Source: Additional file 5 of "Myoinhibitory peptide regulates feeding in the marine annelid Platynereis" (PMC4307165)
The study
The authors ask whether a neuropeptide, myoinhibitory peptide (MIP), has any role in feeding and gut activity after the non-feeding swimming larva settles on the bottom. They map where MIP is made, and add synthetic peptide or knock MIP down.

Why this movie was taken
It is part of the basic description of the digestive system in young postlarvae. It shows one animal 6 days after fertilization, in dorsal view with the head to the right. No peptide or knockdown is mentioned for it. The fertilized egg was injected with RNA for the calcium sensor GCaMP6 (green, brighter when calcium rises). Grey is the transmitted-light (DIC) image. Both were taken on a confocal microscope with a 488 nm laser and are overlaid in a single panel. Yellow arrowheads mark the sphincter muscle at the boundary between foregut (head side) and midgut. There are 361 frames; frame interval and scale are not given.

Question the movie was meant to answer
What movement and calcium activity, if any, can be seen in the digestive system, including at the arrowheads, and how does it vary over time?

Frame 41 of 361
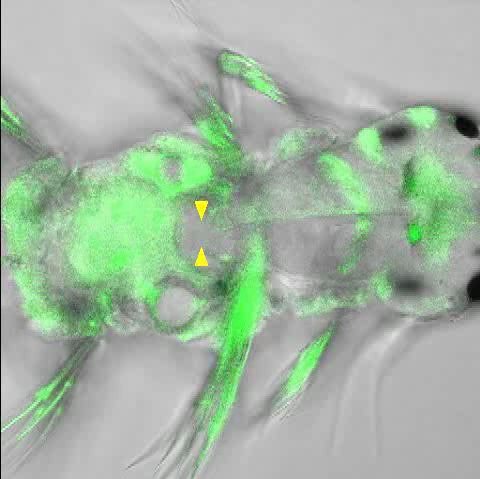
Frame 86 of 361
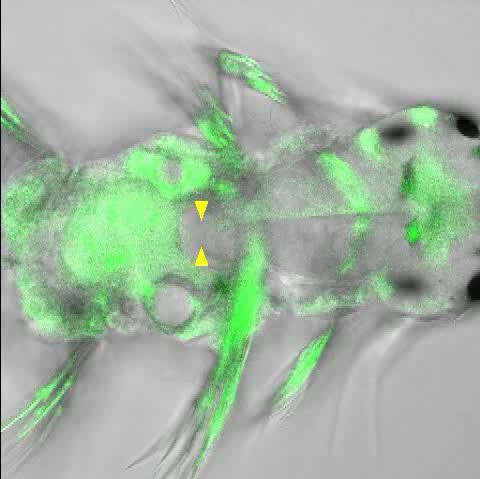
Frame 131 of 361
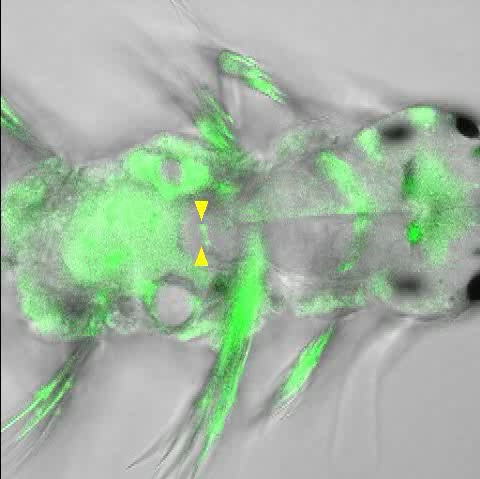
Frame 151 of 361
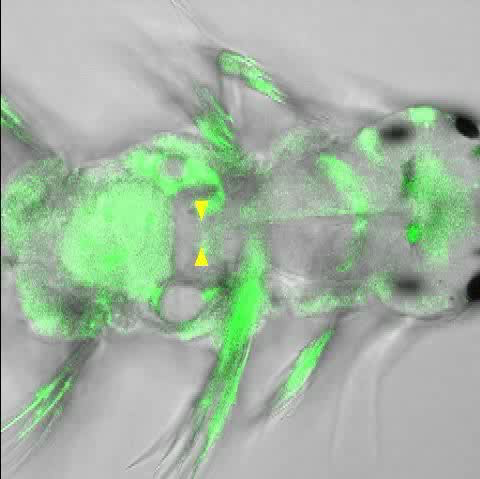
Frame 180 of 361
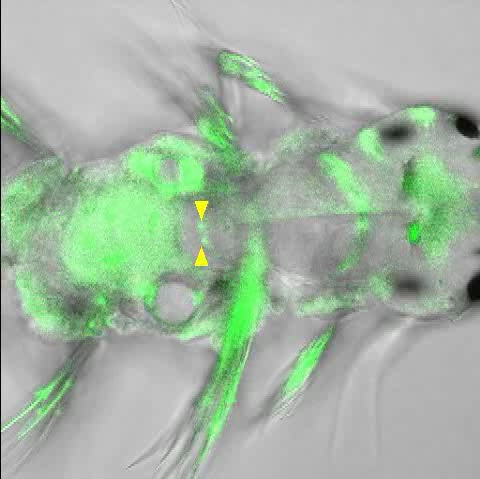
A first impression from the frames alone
The sphincter fires alone, without foregut activity or midgut movement. Seen: a bright pair of spots at 101-108 (clear at 103) appears and fades while the foregut stays dark and the midgut and droplets barely move. Similar isolated firings occur at 244-253 and 283-290. These lie level with the arrowheads, whereas firings after tailward sequences are displaced toward the midgut. Inference: the sphincter may have its own pacemaker or private nerve supply and may work in two modes, local and sequence-linked. Such a local unit would be a natural target for a gut neuropeptide.

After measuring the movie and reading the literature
Worm's gut valve sometimes fires alone
In one young ragworm, the muscle ring between foregut and midgut lit up with calcium about 15 times, and in 2 of the 14 firings that could be tested nothing else in view was unusually active beforehand, but one optical slice of one animal cannot show whether the ring has its own pacemaker or nerve supply.

What cannot be tested comes first: whether an unseen muscle or nerve outside this optical plane fires before the sphincter, and whether the ring is myogenic, nerve-driven or sensitive to MIP. There is no volume, no perturbation, no second animal and no stated frame interval.

What is seen is narrower than the reader's claim. The ring between foregut and midgut lights up about 15 times in 361 frames. The firing at 101-107 is genuine: a pair of spots brightens more than tenfold over quiet level and fades. Beforehand the foregut, head and midgut are unremarkable, and the midgut and droplet move less than usual. Applying the same measures to all firings, 2 of 14 testable ones (101 and 131) have nothing unusual in view beforehand and lie outside a running sequence. About one would pass by chance, so they are not shown to be a class of their own.

The reader's other examples weaken. At 283 the foregut is quiet but the midgut moves at about twice its median rate. At 244 the previous foregut-end sequence is still fading and foregut and midgut green are rising. The position difference is not clean: 101 is centred at x 199.8, next to sequence-linked firings at 200.0 and 200.1. Where firings do lie tailward, the whole boundary is pushed tailward.

The simplest account is an irregularly self-active ring (intervals 12-52 frames, CV 0.43) that is also recruited into swallow-like sequences. I put this at about half. The source already says this muscle 'showed regular contractions' in this movie. In 2-month juveniles, gut peristalsis persists with neurotransmission inhibited and needs gap junctions, and posterior foregut muscle is smooth. Local activity here is therefore expected, though nobody isolated this sphincter in what I read. Against it, most firings coincide with some other raised signal, so an out-of-plane swallowing programme remains a serious rival. In the two cleanest firings the spots hardly change separation, so calcium is shown but constriction is not.

A tempting relax-before-swallow pattern, with the foregut-end band starting just after a sphincter firing ends, gave p 0.003 with hand-set events but 0.006 to 0.26 with automatic ones. I no longer rely on it. The MIP link is anatomical only; the plotted peptide tests concern gut activity, pharynx extension and feeding. Neither other movie opened can test the calcium claim.

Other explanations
1. The ring is driven by foregut muscle or nerve activity outside this plane, as part of a swallowing programme (about 30%). For: only 2 of 14 firings are clean in plane; 131-135 is followed at 136 by the foregut-end band. Against: no driver seen before 101 or 131. 
2. Private nerve supply, e.g. MIP or other neurons at the boundary (about 10%). For: MIP neurons lie in the sphincter at 1 month. Against: no neuron resolved, no perturbation. 
3. Two distinct modes, local and sequence-linked, as the reader proposed (about 5%). Against: positions overlap; 2 clean of 14 is near chance for a continuum. 
4. Midgut stretch triggers the ring (about 4%). Midgut flow is raised at 28, 224 and 283 (85th percentile each); not at 101 or 131; no overall correlation. 
5. Motion, focus or codec artefact (about 1% for 101). Against: flow is low and other structures do not brighten.

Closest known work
Nearest: PMC4307165 (source, opened in passages). Same muscle and movie, 'regular contractions'. Left as new: intervals are irregular (CV 0.43), and 2 of 14 firings have no visible precursor in this plane. 
PMC5167519 (opened in passages): Platynereis posterior foregut, midgut and hindgut muscle is smooth; peristalsis from 6 dpf; persists with neurotransmission inhibited and depends on gap junctions, at 2 months. Differs: the passages read do not isolate the sphincter or image its calcium. 
PMC8821699 (opened, abstract and introduction passages): zebrafish larval gut GCaMP in circular muscle, with a regular weak cycle regardless of bolus. Differs: vertebrate, no foregut-midgut valve in what was read. 
PMC8022552 (opened; little relevant returned, otherwise abstract): light regulates pyloric opening in sea urchin larvae. 
PMC10844222 (abstract only): mouse internal anal sphincter has myogenic pacemakers that make calcium waves.

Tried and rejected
Position classes: centroids overlap. Relax-before-swallow timing: hand-set lags 3, 0, 13, 1 gave p 0.003, but automatic detection over 12 threshold pairs gave p 0.006-0.26, with 4 of 12 above 0.17; kept only as a weak lead. Midgut-front correlation (rho -0.59): the detector often locked onto the sphincter spots. Sphincter against motion cross-correlation: nothing above shift nulls. Codec explanation: apparent 15-frame keyframes (inferred) coincide only with onsets 150 and 165. Spot separation as proof of contraction: fails in the two cleanest firings. MOESM15 kymograph: too disturbed by body movement and jumps.

